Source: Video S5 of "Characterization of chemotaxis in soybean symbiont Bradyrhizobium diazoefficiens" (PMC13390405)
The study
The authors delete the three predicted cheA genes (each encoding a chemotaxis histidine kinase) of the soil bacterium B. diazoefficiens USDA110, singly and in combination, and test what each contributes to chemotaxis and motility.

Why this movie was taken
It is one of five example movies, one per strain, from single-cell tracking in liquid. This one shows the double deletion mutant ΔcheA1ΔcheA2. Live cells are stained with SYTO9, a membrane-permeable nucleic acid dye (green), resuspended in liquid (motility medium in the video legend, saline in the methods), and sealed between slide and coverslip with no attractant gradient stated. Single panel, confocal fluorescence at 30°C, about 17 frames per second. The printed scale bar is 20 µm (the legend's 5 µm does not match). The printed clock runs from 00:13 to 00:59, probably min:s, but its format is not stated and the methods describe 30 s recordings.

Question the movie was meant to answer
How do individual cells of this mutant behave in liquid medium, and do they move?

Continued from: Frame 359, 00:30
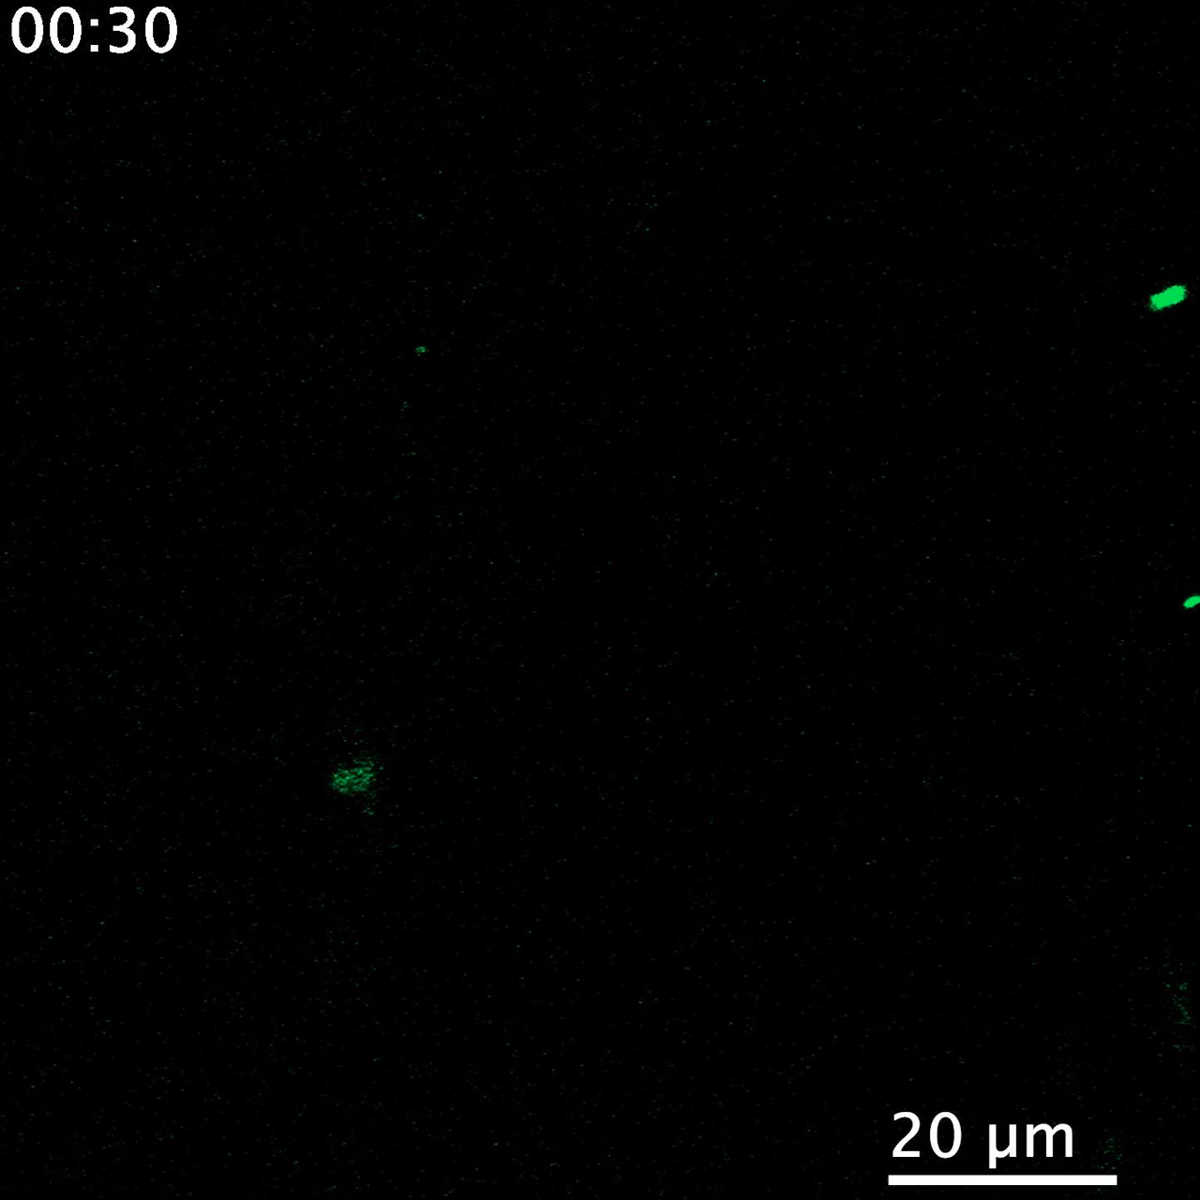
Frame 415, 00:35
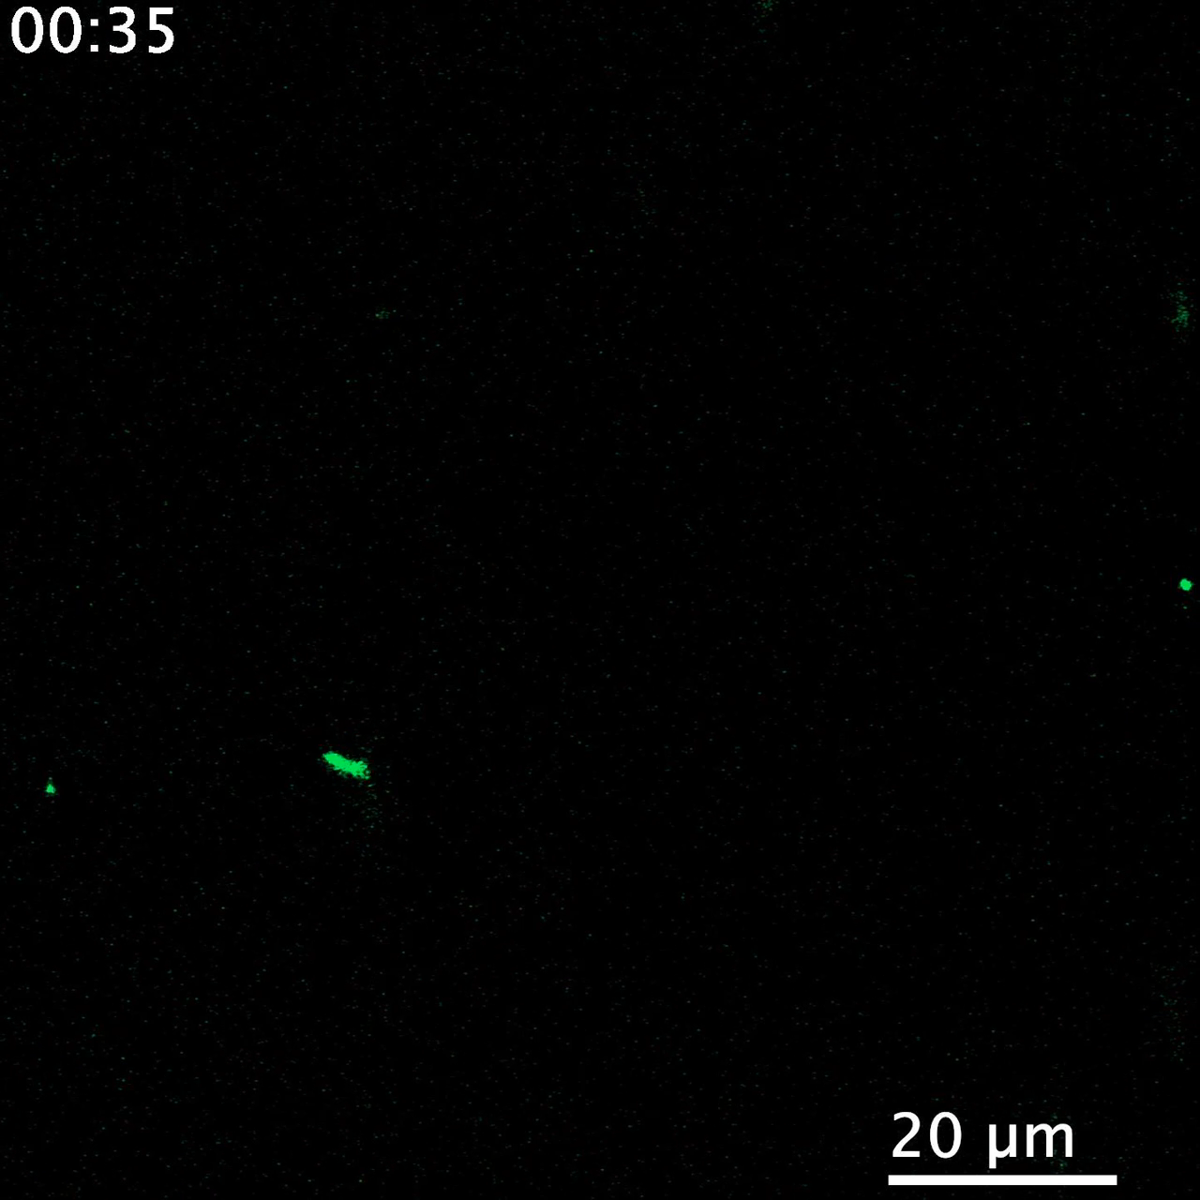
Over this interval of nearly five seconds, the persistent mutant cells behave mostly like rods diffusing in liquid, and no cell makes a swimming run through the focal plane. The upper rod goes from crosswise to steep, to compact, crosswise and steep again, ending patchy and nearly lost, probably tipping and leaving the plane, yet it ends less than 2 µm from where it started. Its fastest turn, about 100° in half a second, begins from a compact, nearly end-on view, where a small tilt changes the apparent direction greatly. Most other turns are within reach of Brownian rotation, so the flagellar torque I inferred last time was at most intermittent.

The lower rod meanwhile sharpens from a diffuse patch to a clear rod, so the two are changing depth independently. The small edge cell dims and returns within 2 µm, ending slightly inward while the upper rod shifts outward, which weakens the shared-drift explanation.

A small cell appears at the opposite edge at the end; one sighting cannot identify swimming. The absence of runs for a few seconds does not show that motility has stopped, since swimmers at other depths would not be seen.

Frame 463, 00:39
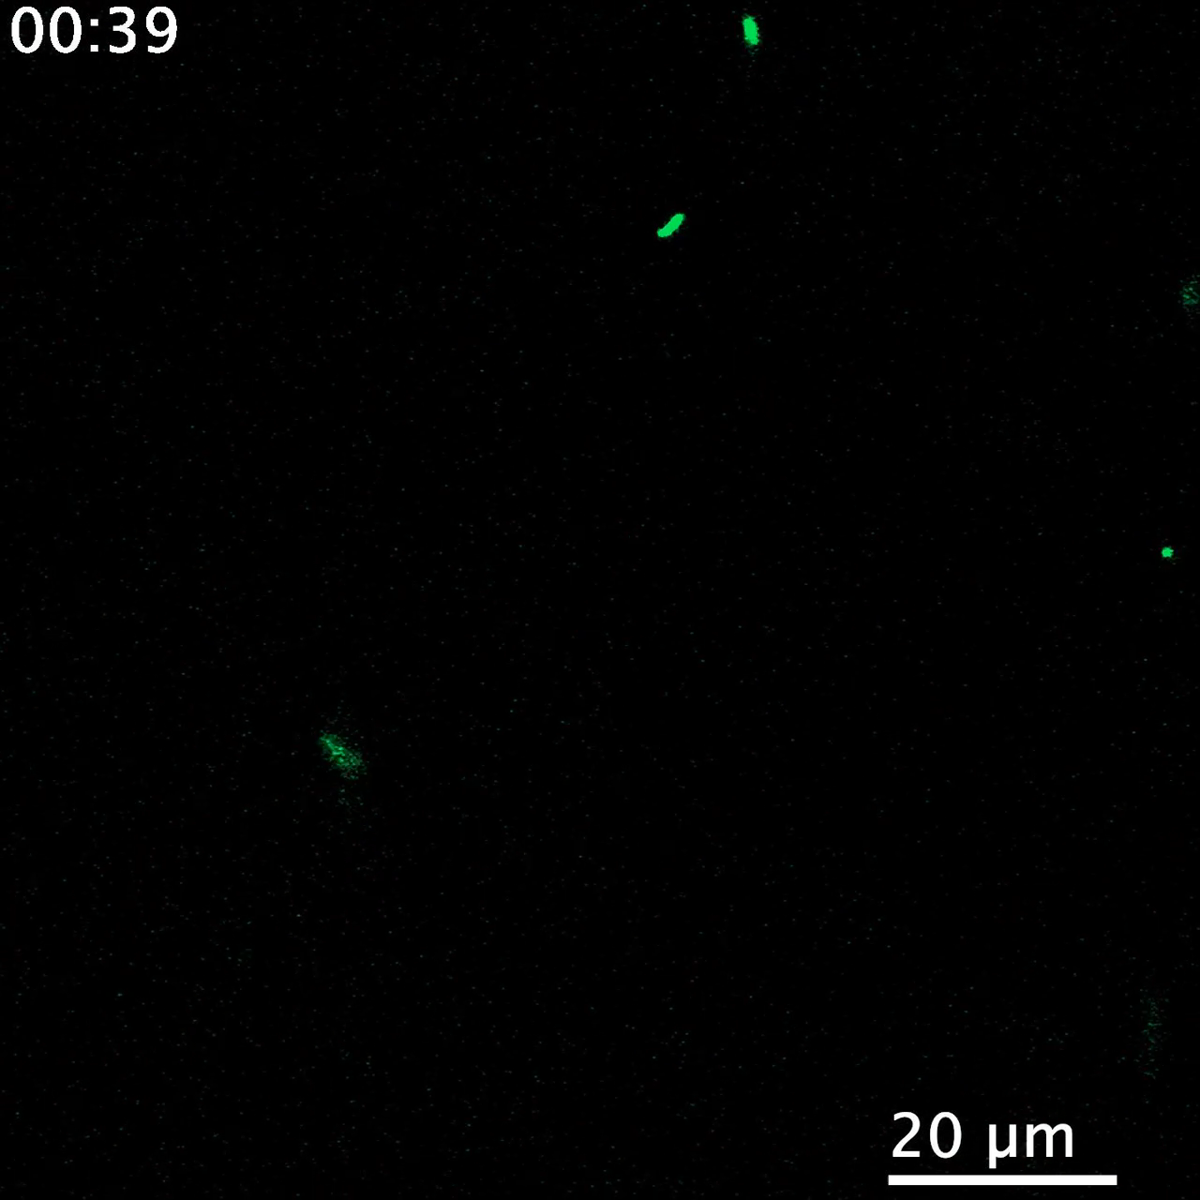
The persistent mutant cells again behave mostly like rods tumbling in liquid, and no cell makes a run through the plane. A cell inward of the upper rod comes into focus as a compact spot, then becomes a rod about 3 µm long. It moves only about 4 µm in roughly 3 s, slightly beyond typical diffusion, so weak thrust is possible but not needed. The small edge cell shifts about 3 µm another way and briefly lengthens before looking compact again. Both fit rods tipping out of the plane, so tilt probably explains more of the compact shapes than I allowed earlier.

The lower rod fades in place as the upper rod sharpens and dims again, and a cell settles into view at the upper edge; such independent changes argue against focus drift. The cell at the opposite edge shifts less than 1 µm and then fades, so it leaves by changing depth rather than by a run in the plane. The slow cells probably lack working flagella or enough motor power, but SYTO9 cannot show which.

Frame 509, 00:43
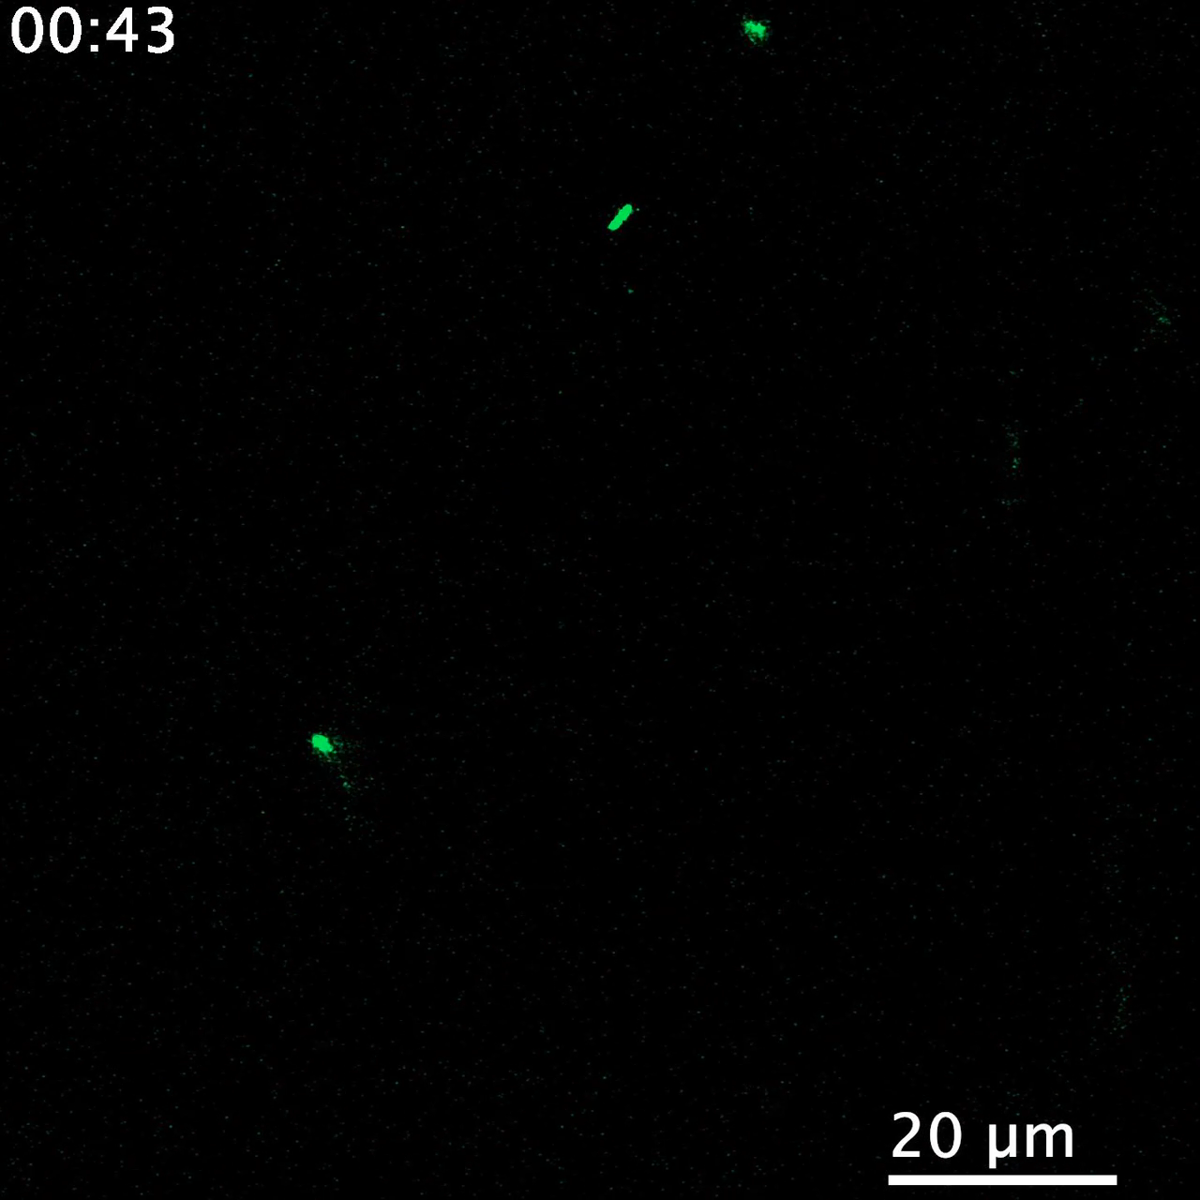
Swimming through the plane returns after several seconds without a run, while the persistent mutant cells keep tumbling. One cell enters at the lower corner, heads inward and then curves away by about 50°, covering roughly 16 µm in one second before fading, about 16 µm/s with no reversal. Two other small cells, one beside the lower rod and one farther inward, each move about 4 µm between two sightings, fast enough for swimming at about 23 µm/s but too brief to show turning.

The rod inward of the upper rod goes from slanted to nearly upright, shortens to a compact body, then lengthens again, so it probably tips toward end-on and back. Meanwhile it shifts about 4.5 µm, mostly in one direction, over roughly 4 s. Its long axis keeps changing while the direction does not, which weakens the weak thrust I allowed earlier. The upper and lower rods also shift about 3 and 1 µm the same way, so slow local drift may contribute, though the cell at the upper edge barely moves.

The lower rod sharpens into a bright spot with a faint tail, probably one end in focus and the rest tilted away.

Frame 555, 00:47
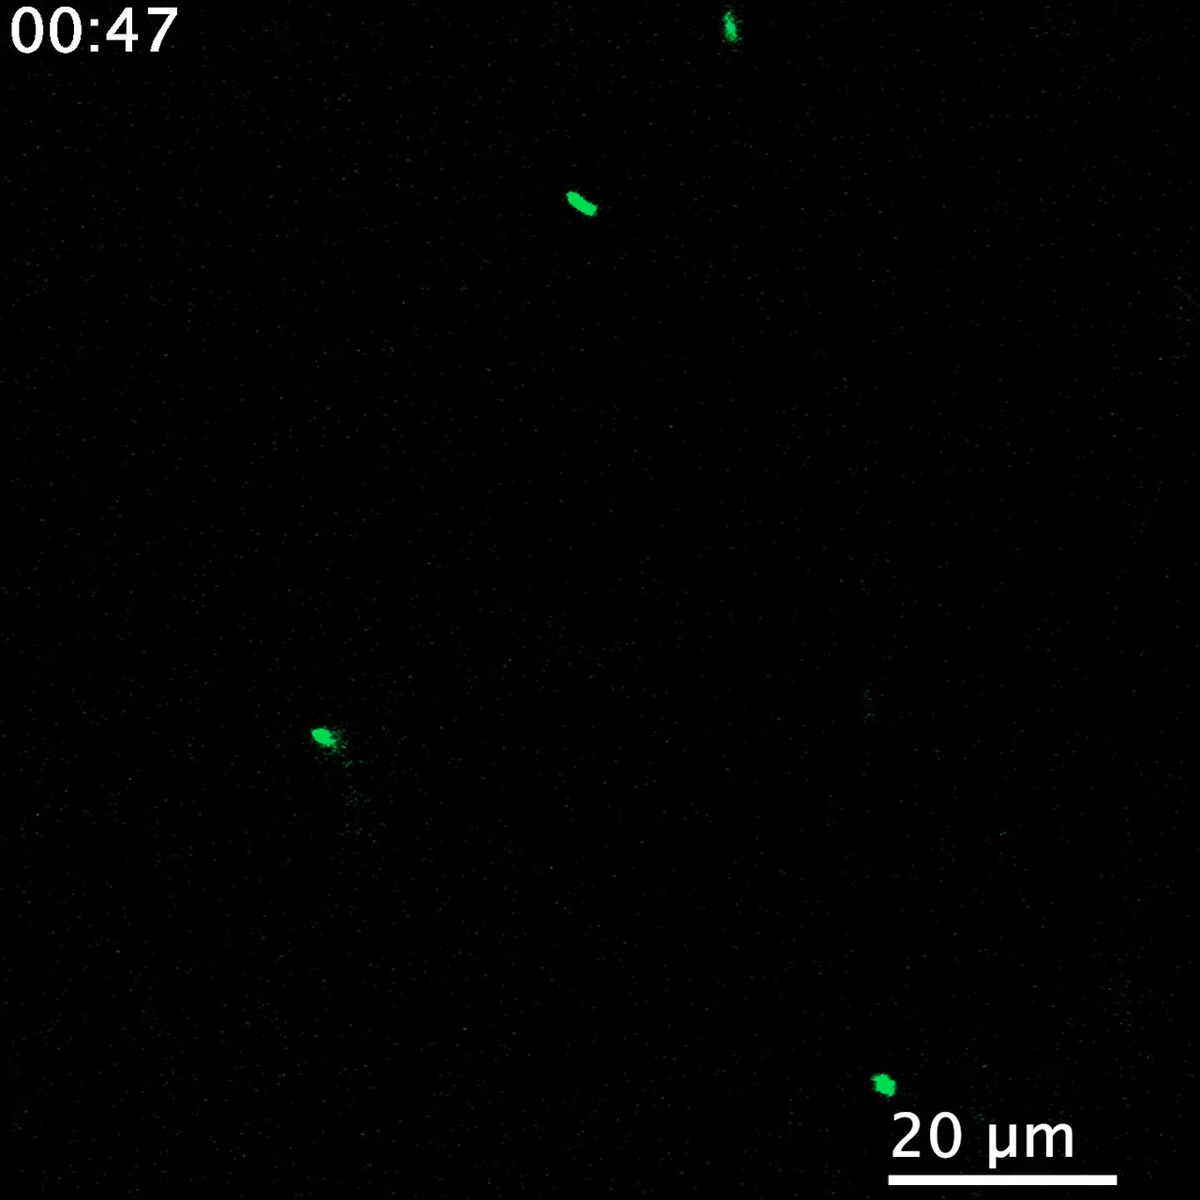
Flagellar swimming continues in some mutant cells while the persistent cells move mostly like passive rods. One swimmer leaves past the lower edge after about 8 µm in a third of a second, near 25 µm/s; another enters at the corner above the upper rod's place and covers about 5 µm at 15 µm/s; a third passes out at the upper edge within two sightings. Their headings differ, so no common flow carries them. A blurred cell farther toward the side edge moves about 8 µm in one general direction over 1.4 s, sharpening and then blurring; at about 6 µm/s it is probably swimming slowly or obliquely through the plane.

Over about 4 s the rod inward of the upper rod turns by nearly a right angle, but in uneven steps of up to nearly 50° with partial turns back, as Brownian rotation with some tipping would produce. It also shifts about 3.5 µm, mostly late, while the cell at the upper edge moves about 2 µm the same way but mostly earlier. Because the two are out of step and the lower rod barely moves, a uniform flow cannot explain this; diffusion, local drift or weak thrust could.

A compact cell comes into view low in the field at the end. The lower rod's faint tail extends up to about 8 µm, too far for one rod, so part is probably a defocused neighbour rather than its tilted end, as I suggested.

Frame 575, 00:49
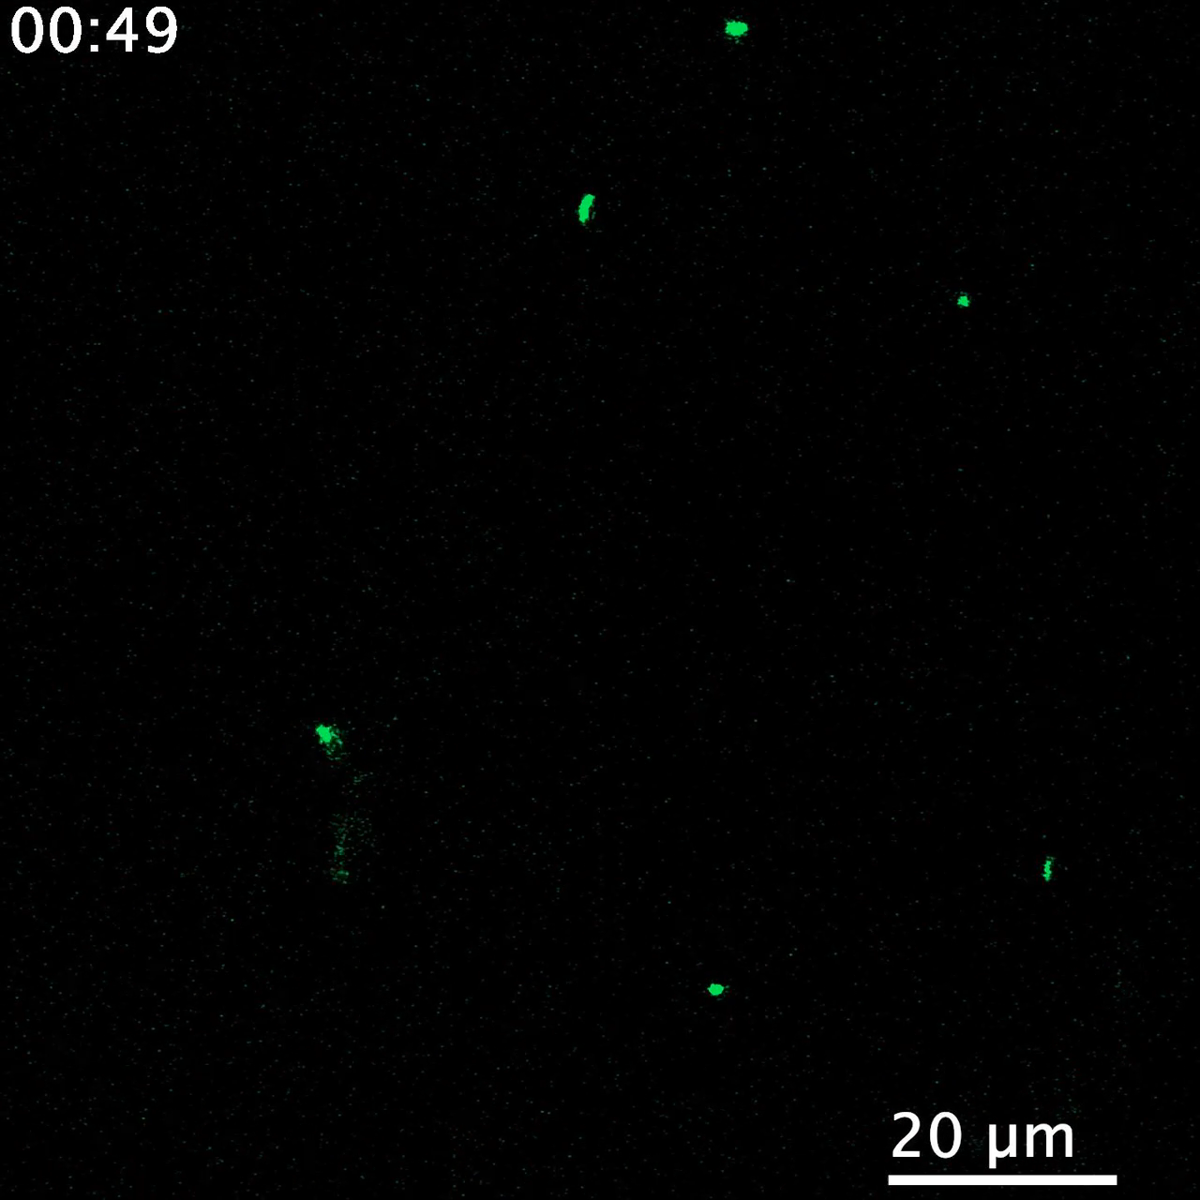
A mutant cell outward of the persistent rods swims toward the upper edge and inward. It appears faintly, sharpens as it goes, and covers about 9 µm in 0.7 s, averaging roughly 13 µm/s by the printed clock; diffusion would give about 1 µm. Its steps are uneven, alternating between about 1.5 and 3 µm, and the last is short as the cell becomes compact. Uneven thrust, or swimming redirected along the optical axis, could explain this; so short a track cannot separate them.

The rod nearby rotates by about 70° while shifting under 1 µm, and the upper-edge cell goes from upright through compact to crosswise, both compatible with Brownian tumbling. The lower-edge cell moves 2–3 µm at most before fading, so its loss is mainly a change of depth. Another cell appears in the lower field, elongated and then compact.

Beside the lower rod, the blurred signal is now separated by a gap and brighter, supporting a second, defocused cell.

